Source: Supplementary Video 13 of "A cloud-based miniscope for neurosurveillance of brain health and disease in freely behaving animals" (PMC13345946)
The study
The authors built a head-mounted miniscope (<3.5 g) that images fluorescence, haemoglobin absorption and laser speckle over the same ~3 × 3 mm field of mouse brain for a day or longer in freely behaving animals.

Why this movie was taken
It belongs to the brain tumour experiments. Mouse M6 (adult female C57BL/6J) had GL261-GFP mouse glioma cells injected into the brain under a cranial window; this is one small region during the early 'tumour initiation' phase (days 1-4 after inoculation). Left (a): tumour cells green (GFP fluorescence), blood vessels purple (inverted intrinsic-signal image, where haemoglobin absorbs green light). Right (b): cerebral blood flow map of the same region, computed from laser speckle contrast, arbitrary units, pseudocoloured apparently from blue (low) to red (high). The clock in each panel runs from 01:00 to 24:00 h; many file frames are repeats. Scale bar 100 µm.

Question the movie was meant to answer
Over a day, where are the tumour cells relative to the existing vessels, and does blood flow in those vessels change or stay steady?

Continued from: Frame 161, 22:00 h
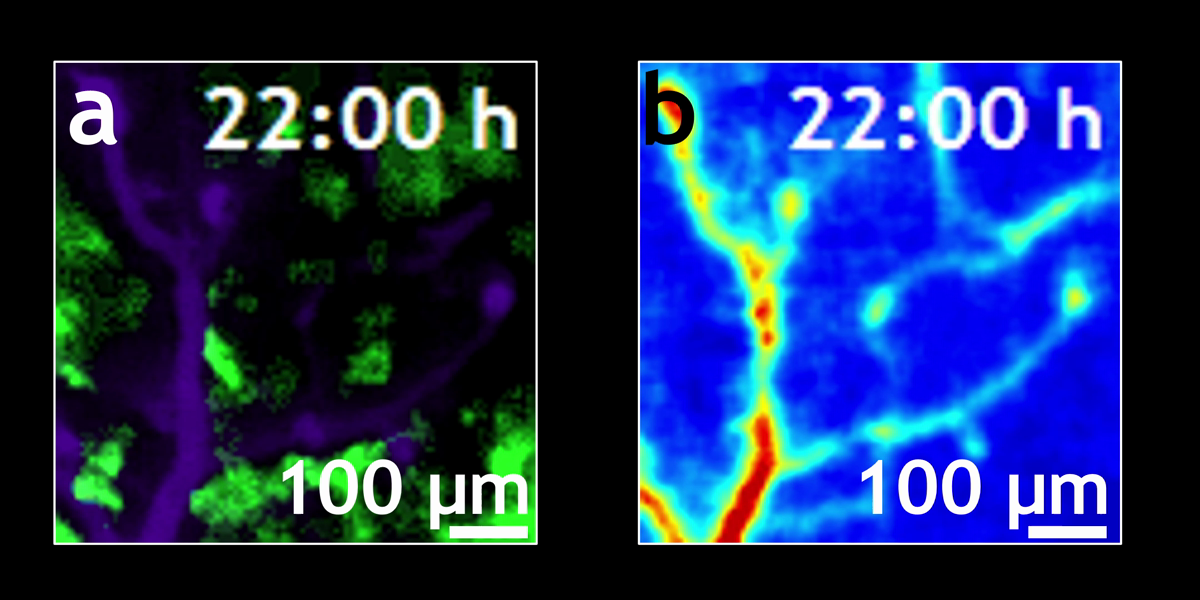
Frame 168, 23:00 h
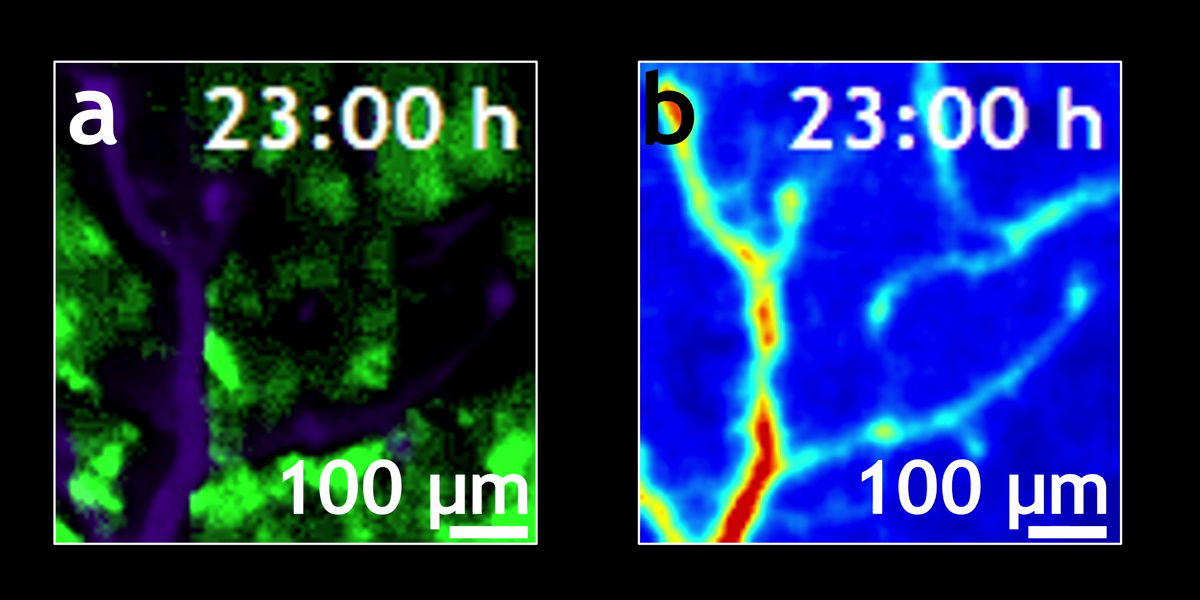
Glioma cells appear to have crossed the trunk: at 23:00 h a small GFP patch emerges at the vessel's far edge, level with the place where the lobe moved onto it. The same mouse's wide-field fluorescence (Supplementary Video 14) shows the body moving steadily across the vessel since 18:00, at a few micrometres per hour, a plausible crawling speed. Whether it passes over or under the vessel cannot be told. The parent clump keeps its upper tip at the near edge for a third hour, but attachment remains unproven.

Blood flow and filling fall back in the tissue and presumed penetrating vessels within the hour, ending the 22:00 rise, while the trunk keeps its calibre, its flow dip and its strong lower flow. Haemoglobin fades from the fine connection and from the far end of the side branch. This probably reflects another reversible shift in vascular tone or systemic state, though movement could contribute.

Dim GFP rises on both sides of the trunk and in the tissue between vessels, too fast and widespread for division or invasion. The wide-field fluorescence does not rise with it, so neither new cells nor unmasking by lower blood volume is supported, and a display effect is likelier.

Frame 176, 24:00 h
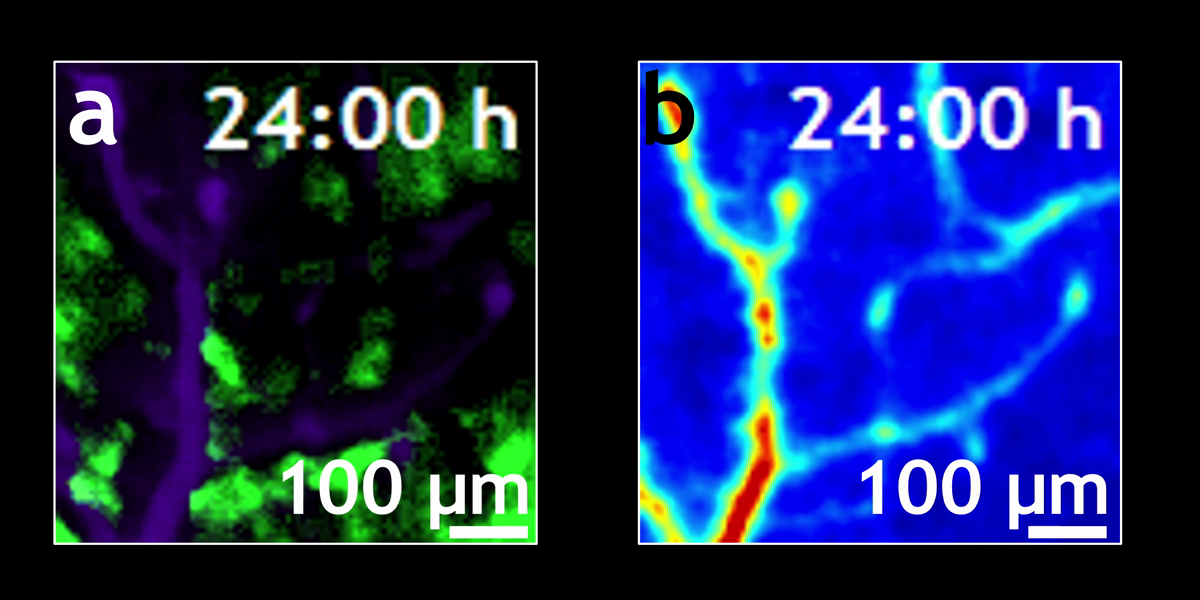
Blood refills the finer vessels over the last hour, although flow does not rise everywhere with it. Haemoglobin signal strengthens in the trunk, the fork's right arm and the upper arc, and the fine connection below the central penetrating vessel returns faintly. Flow signal climbs slightly in the fork's right arm and at the far end of the side branch, but eases along the side branch and does not rise in the tissue. This mismatch points to more blood volume, or a small focus shift, rather than a uniform surge in perfusion.

Dim GFP shrinks around the bright clumps at the same time, much too fast for cell death. The patch at the trunk's far edge stays, which supports cells having crossed the vessel rather than another flicker. The parent clump keeps its place, and its upper end broadens against the near edge for a fourth hour. That fits cells settling there, though attachment is still unproven, and clumps elsewhere have drifted the same way since 13:00 by about half as much, so part of its approach may be imperfect alignment.

Across the day, this region keeps its vessel layout, trunk calibre and flow dip, with reversible flow swings and no visible sprouting. The tumour cells rearrange locally among host vessels that stay perfused.

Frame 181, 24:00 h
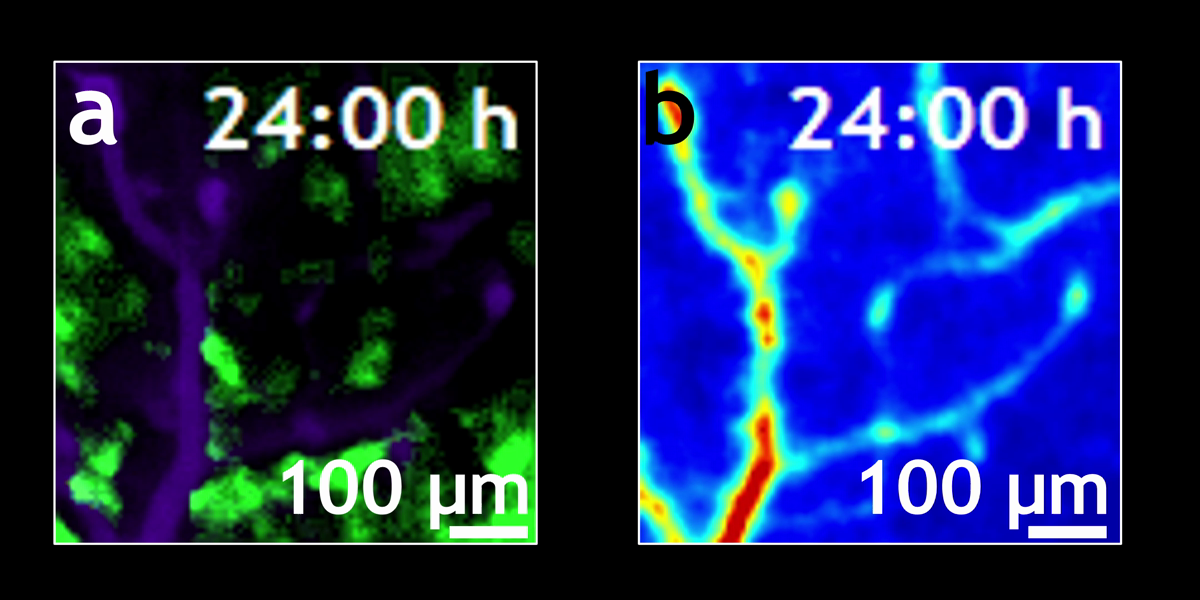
The glioma cells and their host vessels show no new change here, because the clock still reads 24:00 h and both maps repeat the previous frame. No biological time has passed, so this match adds no evidence that the clump beside the trunk has settled there or that flow has steadied.

The day therefore ends with tumour cells scattered mostly between perfused vessels and a few clumps lying against the trunk and side branch. Whether those few go on to co-opt the vessels, as gliomas do in other studies, would need later days and depth-resolved imaging to show.

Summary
GL261-GFP glioma cells occupy cortex supplied by existing vessels. At 01:00 h they form scattered clumps, mostly between vessels. By 15:00 GFP covers much more tissue, and at 24:00 about three times its starting area. Part of this is haze: in a wide-field recording of the same mouse and day (Supplementary Video 14) green signal also rises in tumour-poor cortex and the image softens. The tissue left of the fork and the patch between vessels brighten well beyond that. The clearest cell event is beside the trunk: a clump sends out a lobe at 16:00–17:00, which separates onto the vessel by 18:00–20:00 and reappears at the far edge at 23:00–24:00, while the clump's upper end rests against the near edge from 21:00.

The vessels keep their layout and the trunk its calibre, about 40 µm, with no visible sprouting. Flow peaks at 06:00, dips at 07:00–08:00, recovers by 09:00–10:00, falls at 11:00 and again at 14:00 and 16:00–17:00, and rises briefly at 22:00. By 24:00 flow signal is lower in tissue, upper trunk and presumed penetrating vessels than at 01:00.

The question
Tumour cells lie mainly between vessels, with some against or overlapping the trunk and side branch. Vessel-adjacent GFP increases over the day (compare 01:00, 15:00 and 24:00). A flat projection cannot separate contact from cells above or below a vessel, and part of the shift toward the trunk is shared by clumps elsewhere, so imperfect alignment may add about 10 µm.

Flow is stable in pattern, not in strength. The same vessels stay perfused and the lower trunk always carries the strongest signal, yet flow swings within hours and ends below its start (01:00, 10:00, 14:00, 24:00). The wide-field recording shows each hour averaging brief bouts of raised flow, and the same swings and most of the decline in tumour-poor cortex. They are therefore mainly field-wide rather than local to the tumour. Arousal is a plausible driver, since sleep raises cortical blood volume in head-fixed mice [PMC7758068], but no behaviour is shown here, and one day cannot separate a trend from a daily rhythm.

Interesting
1. A small glioma body leaves its clump, lies over the trunk and emerges at the far edge, moving a few micrometres per hour without visibly narrowing the vessel. The vessel display hides it midway, but the wide-field fluorescence follows it. GL261 cells use vessels to spread in other intravital work [PMC7012982], so this could be early co-option or simply crossing. Confidence is moderate to high for the movement and low for attachment. Two-photon imaging with labelled vessel lumen and tracked nuclei would test it.

2. Upper trunk, tissue and presumed penetrating vessels all lose flow signal between 01:00 and 24:00, and the haemoglobin spot on the fork's right arm shrinks. The lower trunk is at the top of the flow scale early on, so it cannot show whether penetrating vessels fall more. Because tumour-poor cortex declines too, systemic state, daily rhythm or gradual optical change is likelier than tumour signals. Confidence is moderate for the change and low for its cause. Compare a tumour-free mouse, with movement recording and two-photon diameter and red-cell velocity.

3. Dim GFP area flickers opposite to haemoglobin signal (11:00, 15:00, 23:00), but the wide-field fluorescence of the same tissue does not flicker with it. Combining the two signals for display may therefore alter apparent tumour area more than cells or blood masking do. Confidence is high for the association and moderate for the explanation. Test by measuring area on unprocessed fluorescence, with a red or near-infrared reporter and fixed fluorescent beads.

